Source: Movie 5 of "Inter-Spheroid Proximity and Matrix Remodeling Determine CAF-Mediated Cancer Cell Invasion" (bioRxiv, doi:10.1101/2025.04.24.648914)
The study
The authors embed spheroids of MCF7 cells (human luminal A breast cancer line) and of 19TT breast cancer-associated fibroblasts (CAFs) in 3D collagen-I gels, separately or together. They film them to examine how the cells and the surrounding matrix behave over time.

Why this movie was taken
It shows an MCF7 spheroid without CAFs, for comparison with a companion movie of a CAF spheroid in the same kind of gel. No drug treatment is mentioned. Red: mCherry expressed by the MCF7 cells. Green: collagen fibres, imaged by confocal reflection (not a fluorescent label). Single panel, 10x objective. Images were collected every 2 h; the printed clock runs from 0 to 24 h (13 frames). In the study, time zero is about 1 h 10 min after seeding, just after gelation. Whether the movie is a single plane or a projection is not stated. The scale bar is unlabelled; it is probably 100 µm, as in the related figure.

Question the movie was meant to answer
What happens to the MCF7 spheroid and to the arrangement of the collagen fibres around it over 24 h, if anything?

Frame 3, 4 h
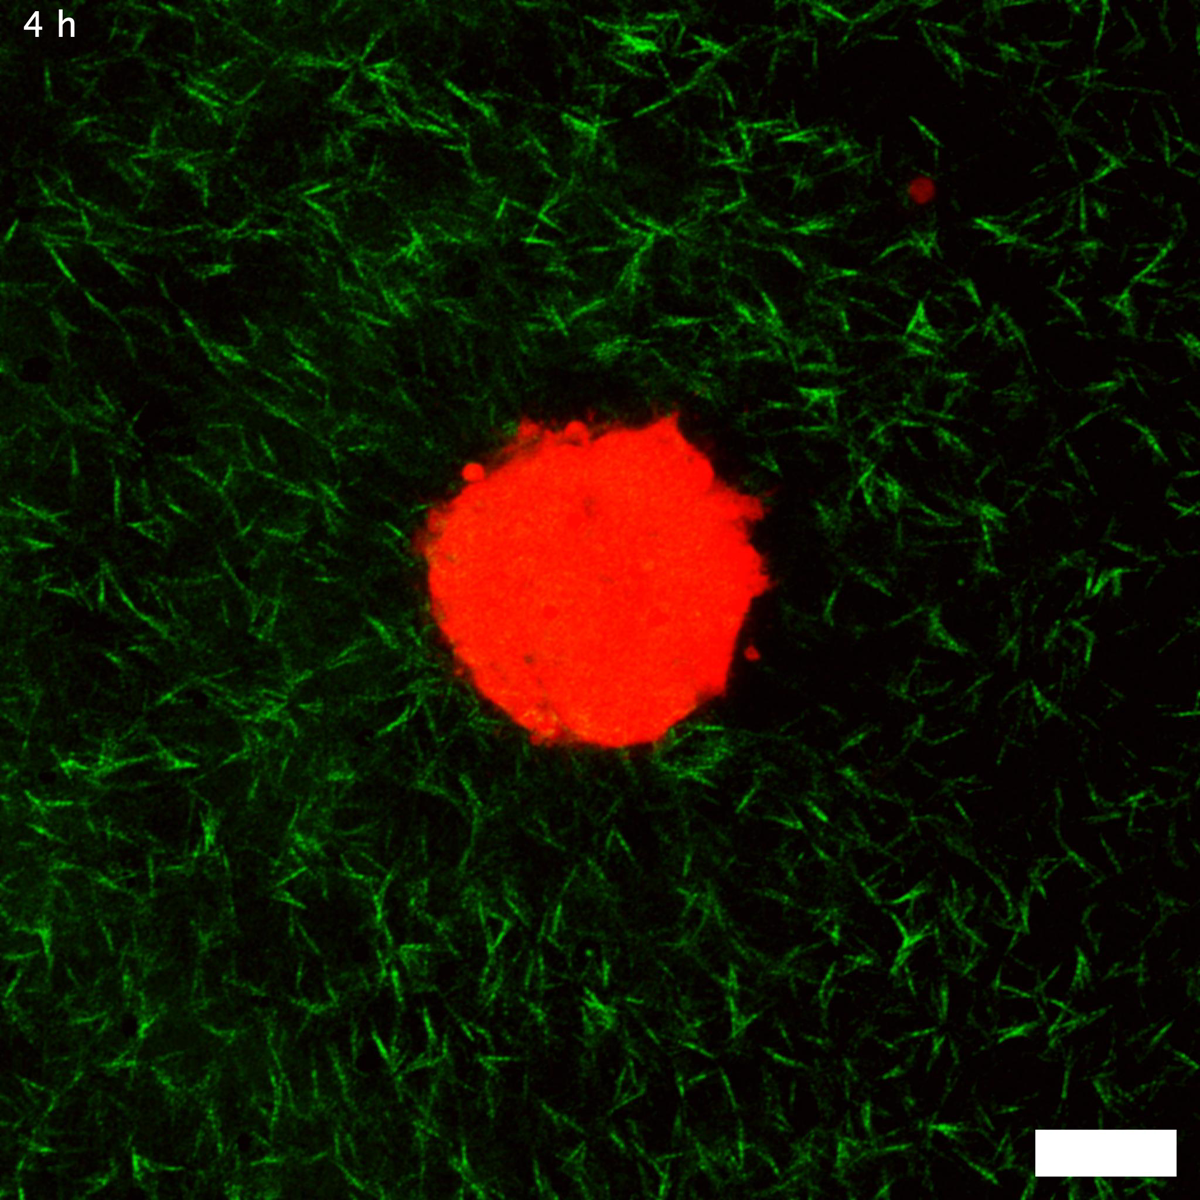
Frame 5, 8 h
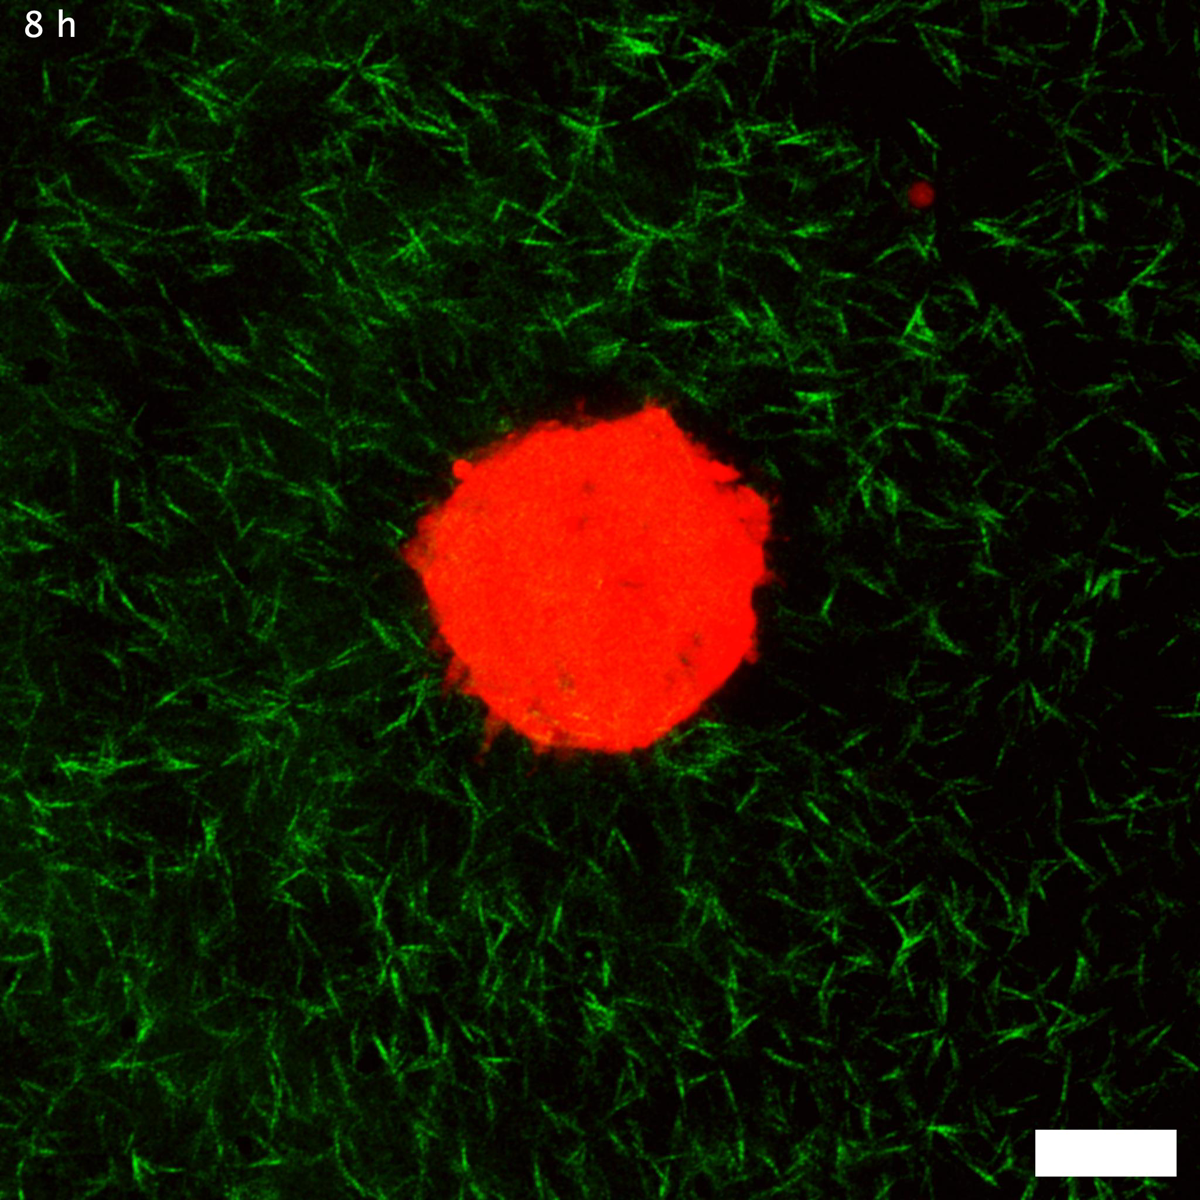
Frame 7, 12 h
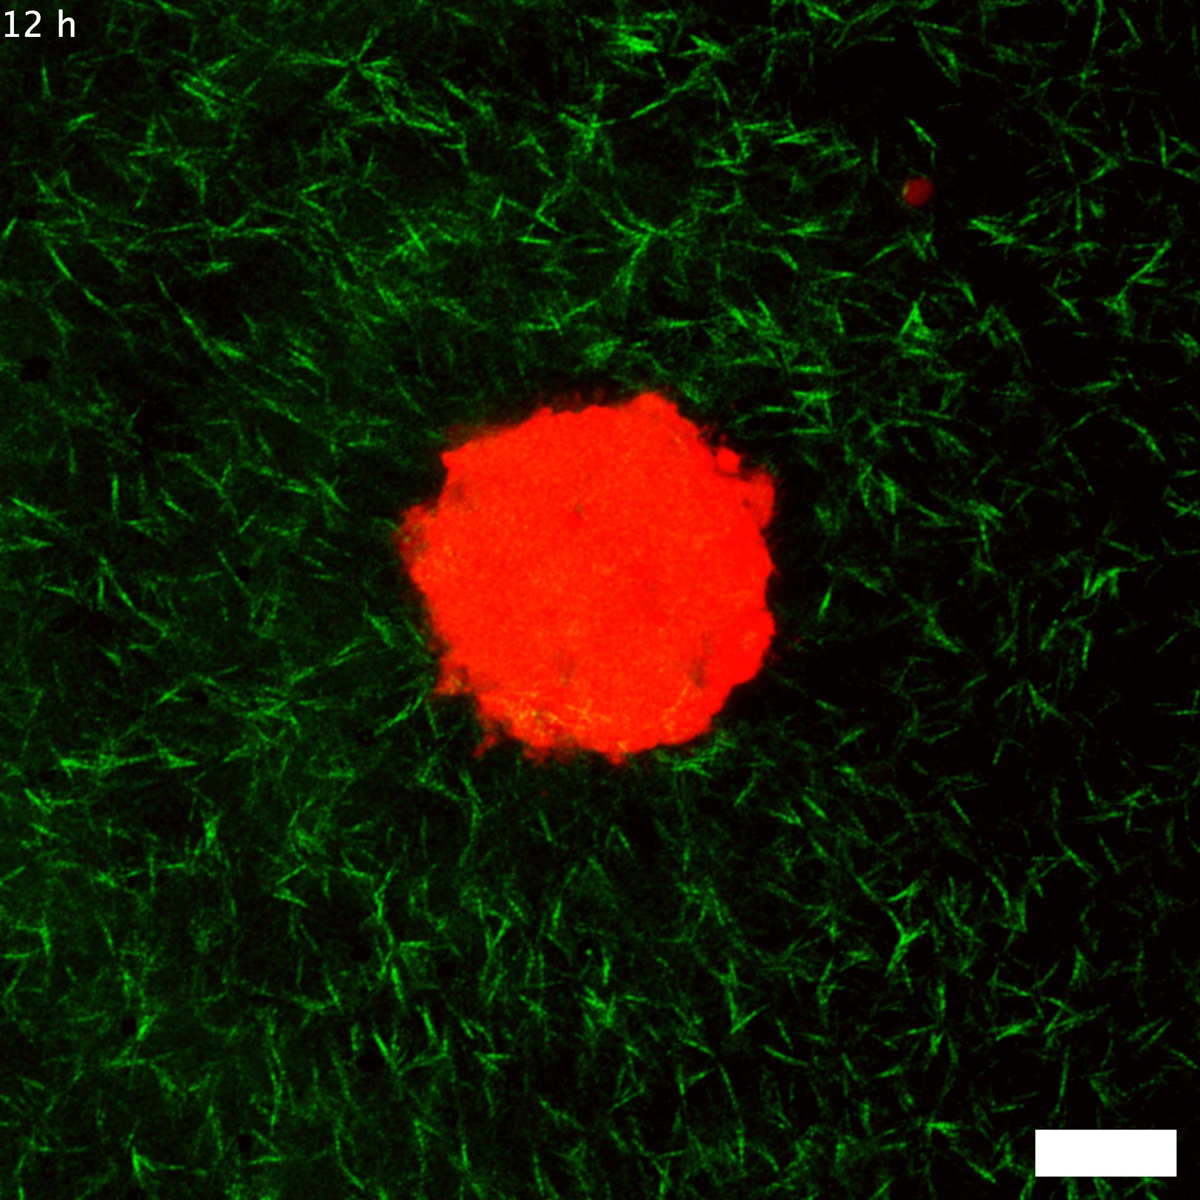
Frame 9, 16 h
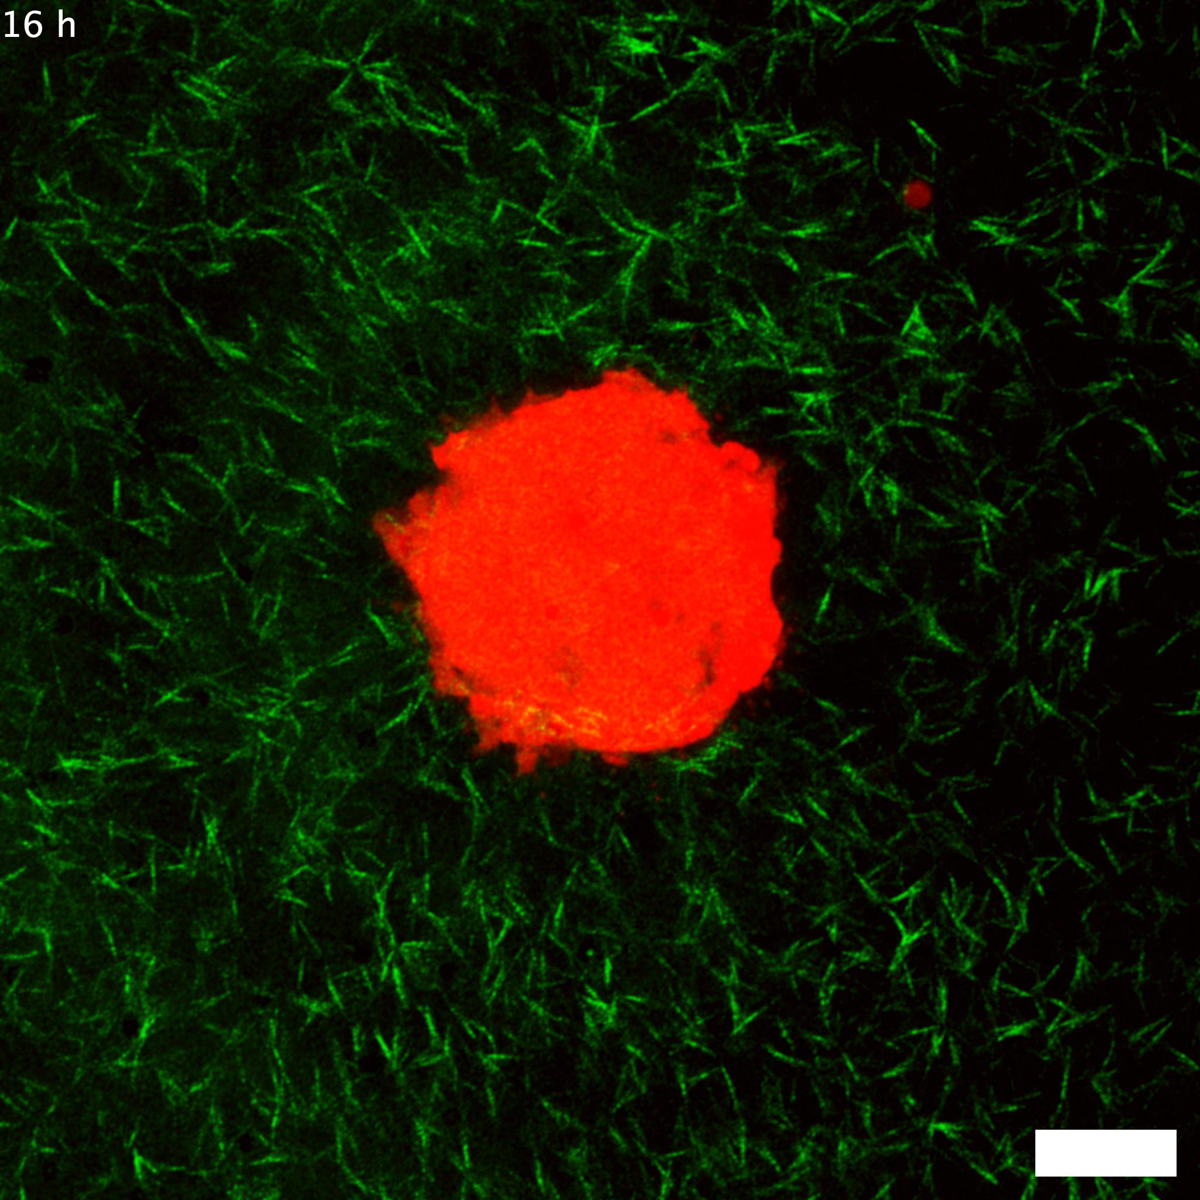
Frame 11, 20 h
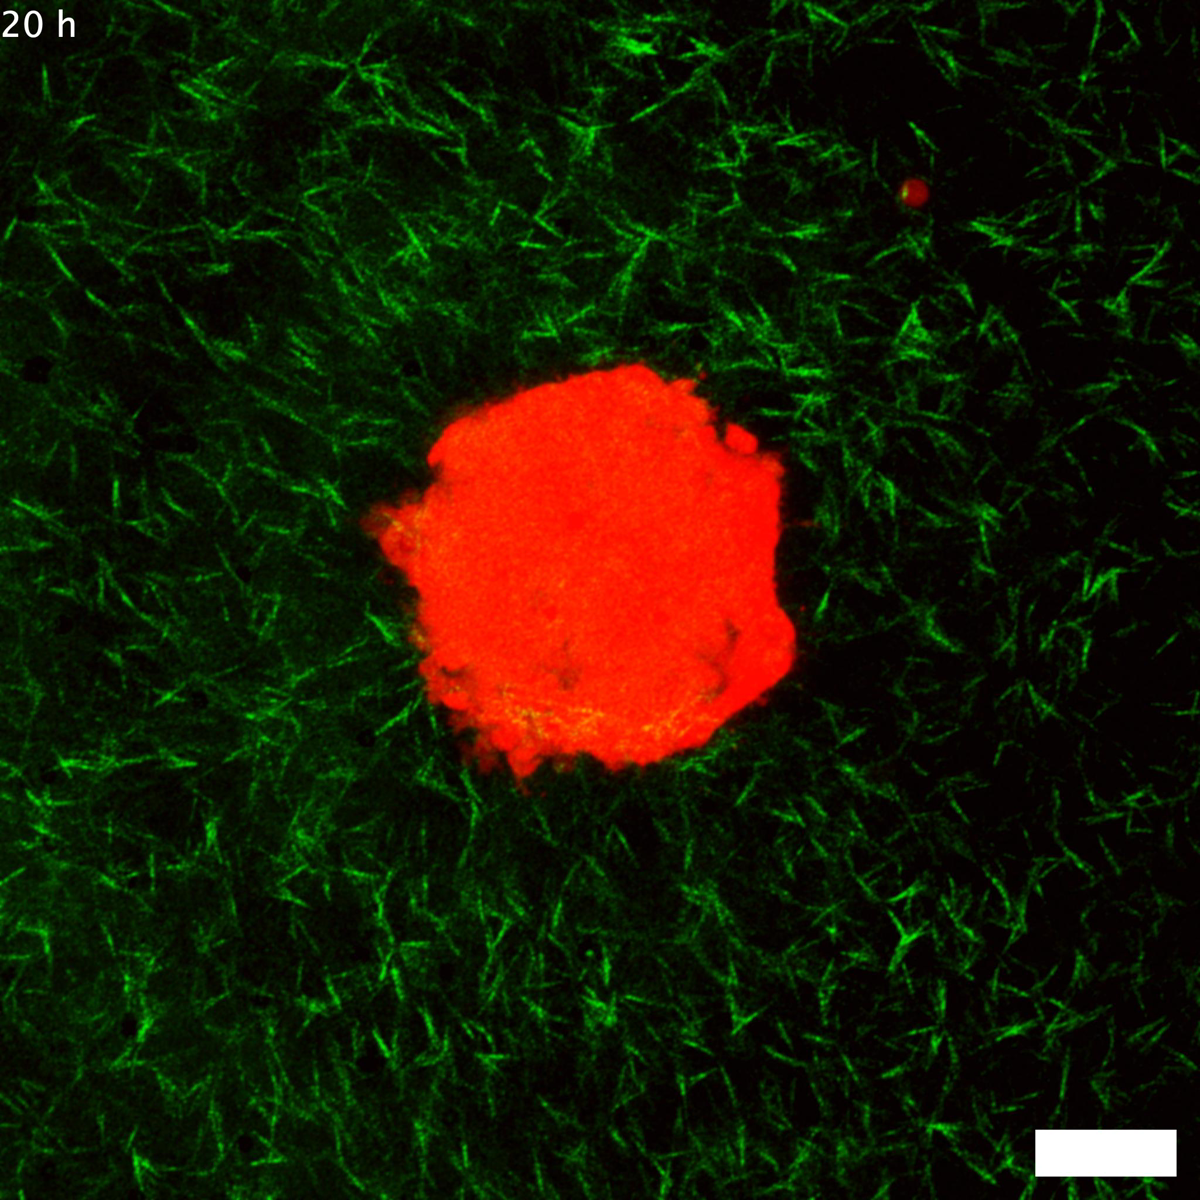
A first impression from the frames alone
Collagen creeps inward while the spheroid border advances outward. Seen: fibres that can be followed from 2 to 24 h shift about 3-4 µm toward the spheroid (earlier measurement, if the bar is 100 µm). The shift is larger above it and fades with distance, while the border moves outward by tens of µm. The isolated mCherry-positive body drifts about 6-7 µm the same way. Established: growth pressing on a matrix should displace it outward, and integrin-actomyosin traction should draw it inward. Inference: weak net traction from a cohesive luminal spheroid may coexist with expansion, so cells advance over or between fibres instead of displacing them. There is no clear radial alignment, so any pull is below what visibly reorients fibres. Gel settling or consolidation is the main alternative.

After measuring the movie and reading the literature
Collagen drifts toward one growing breast tumour spheroid
Over a day, collagen around one growing MCF7 breast cancer spheroid moved a few micrometres inward while the spheroid's edge advanced about 17-54 µm outward, but the only other MCF7-only movie showed no comparable movement, so this is one case of two.

First, what is missing. No cell-free gel, inhibitor, lysis or 3D data exist here, and the only clean repeat came out against the finding. It is therefore a measured displacement in one of two MCF7-alone movies, with its cause untested.

The first reader saw collagen creeping toward an MCF7 spheroid while its border moved outward. In this movie that is correct. From 2 to 24 h the border advanced in 8 of 8 sectors, by about 17-54 µm. Collagen, tracked frame by frame and corrected for drift, moved inward in 93-100% of windows depending on distance, with a median of 3.9 µm near the border and about 8.5 µm above the spheroid. Sector medians were inward in 16 of 16 sectors, also for 12-24 h alone. The movement faded with distance; a sink at the spheroid fits better than isotropic shrinkage, though a general affine strain explains about half the variance by itself. The 0-2 h step is larger but the fibre pattern changes, so focus probably shifted.

In the second MCF7-only movie, area grew 1.6-fold in 24 h, yet the sink term stayed within about half a micrometre of zero, although injected sinks were recovered. The CAF positive control gave a far stronger sink, and Movie 2 is dominated by its CAF spheroid.

Cell traction is my slight preference (about 45%). Thin protrusions extend into a fibre-poor zone above the spheroid, which then closes, and inward motion persists late. Passive settling or recoil of a young gel is nearly as likely (about 40%): motion is fastest early and absent in Movie 1. I tested whether fibre-poor sectors moved most. They did not over 2-24 h, and only weakly over 12-24 h; the emptiest sector, to the east, moved little. That helps neither account.

The paper found fibre orientation, brightness and void fraction unchanged around MCF7 spheroids and wrote that this movie shows an absence of remodelling. I found no displacement measurement. Alignment is not consistently changed in my data either, so the point is narrow: orientation statistics can miss a small translation.

The phenomenon is known. Drug-treated glioblastoma spheroids expand while their gel moves inward; growing CT26 spheroids pull collagen in; so do MCF-10A spheroids. What is left as new is the MCF7 line, in a single spheroid. Bead tracking in 3D around several MCF7 spheroids and inert beads, with blebbistatin and final lysis, would decide it.

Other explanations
1. Passive gel relaxation, settling or recoil into a fibre-poor zone left at seeding, about 40%. For: fastest early, sink centre toward the upper side, fibre-poor zone N/NE (near/far texture 0.31), absent in Movie 1 where texture is 0.48-0.98. Against: the emptiest sector (E, 0.24) moved only -3.1 px; fibre-poorness did not predict movement for 2->24 h (Spearman 0.0 in 8 sectors, 0.26 p 0.33 in 16), and only weakly for 12->24 h (0.57, nominal p 0.02, one of four tests, sectors not independent). These same results weaken a gap-guided traction story.
2. Uniform shrinkage or magnification change, about 5% as main cause. For: affine alone R2 0.53-0.60. Against: displacement falls with distance; sink adds 0.16-0.20.
3. Focus shift or axial movement of tilted fibres, about 10%, not excluded: one plane is shown.
4. Stage drift: real, 2-3 px, but cannot make opposite sides converge; removed.
5. Poroelastic or surface-tension effects (PMC11069407): not separable from 1 or traction.

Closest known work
Nearest, opened: PMC11069407. Glioblastoma spheroids in collagen: with an NKCC1 inhibitor the spheroid expands while the gel moves inward; modelled by peripheral cell-matrix contraction at low surface tension. Same: outward border, inward gel. Differs: cell type, drug, hours not a day.
PMC4896628 (opened): CT26 spheroids push nearby collagen outward while collagen about 30 µm further out is pulled in from 3 h; tension shown by laser cutting. Differs: another line; a pushed zone not seen here.
PMC11078555 (opened): all three breast lines tested, including epithelial MCF-10A, draw collagen toward spheroids (about 10% of radius by 60 h for MDA-MB-436, MCF-10A similar). Differs: spheroids on top of collagen; no MCF7.
PMC10875056 (opened): MCF7 in collagen and agarose; displacement used only for outward expansion stress in agarose.
PMC10585335 (opened): spheroid contractility with stromal cells; no MCF7 hit.
PMC7192581 (abstract only): spheroid contractility from collagen deformation.
Left as new: only the cell line, untreated MCF7, in one spheroid.

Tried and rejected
Stage drift as whole cause. Isotropic shrinkage alone. Radial alignment: none consistent. Gap predicting movement: null for 2->24 h, weak for 12->24 h; my earlier wording that collagen moved most where the gap was is withdrawn, because the E sector contradicts it. Movie 2 sink at MCF7 (R2 up to 0.81): the map shows convergence mainly on the CAF spheroid and little horizontal motion right of MCF7, so not counted. First small-window tracking returned nothing through my masking error, corrected in a check. The free-centre bootstrap for 2->13 and partly 4->13 was unstable. The 0->2 h step was set aside for the fibre-pattern change.

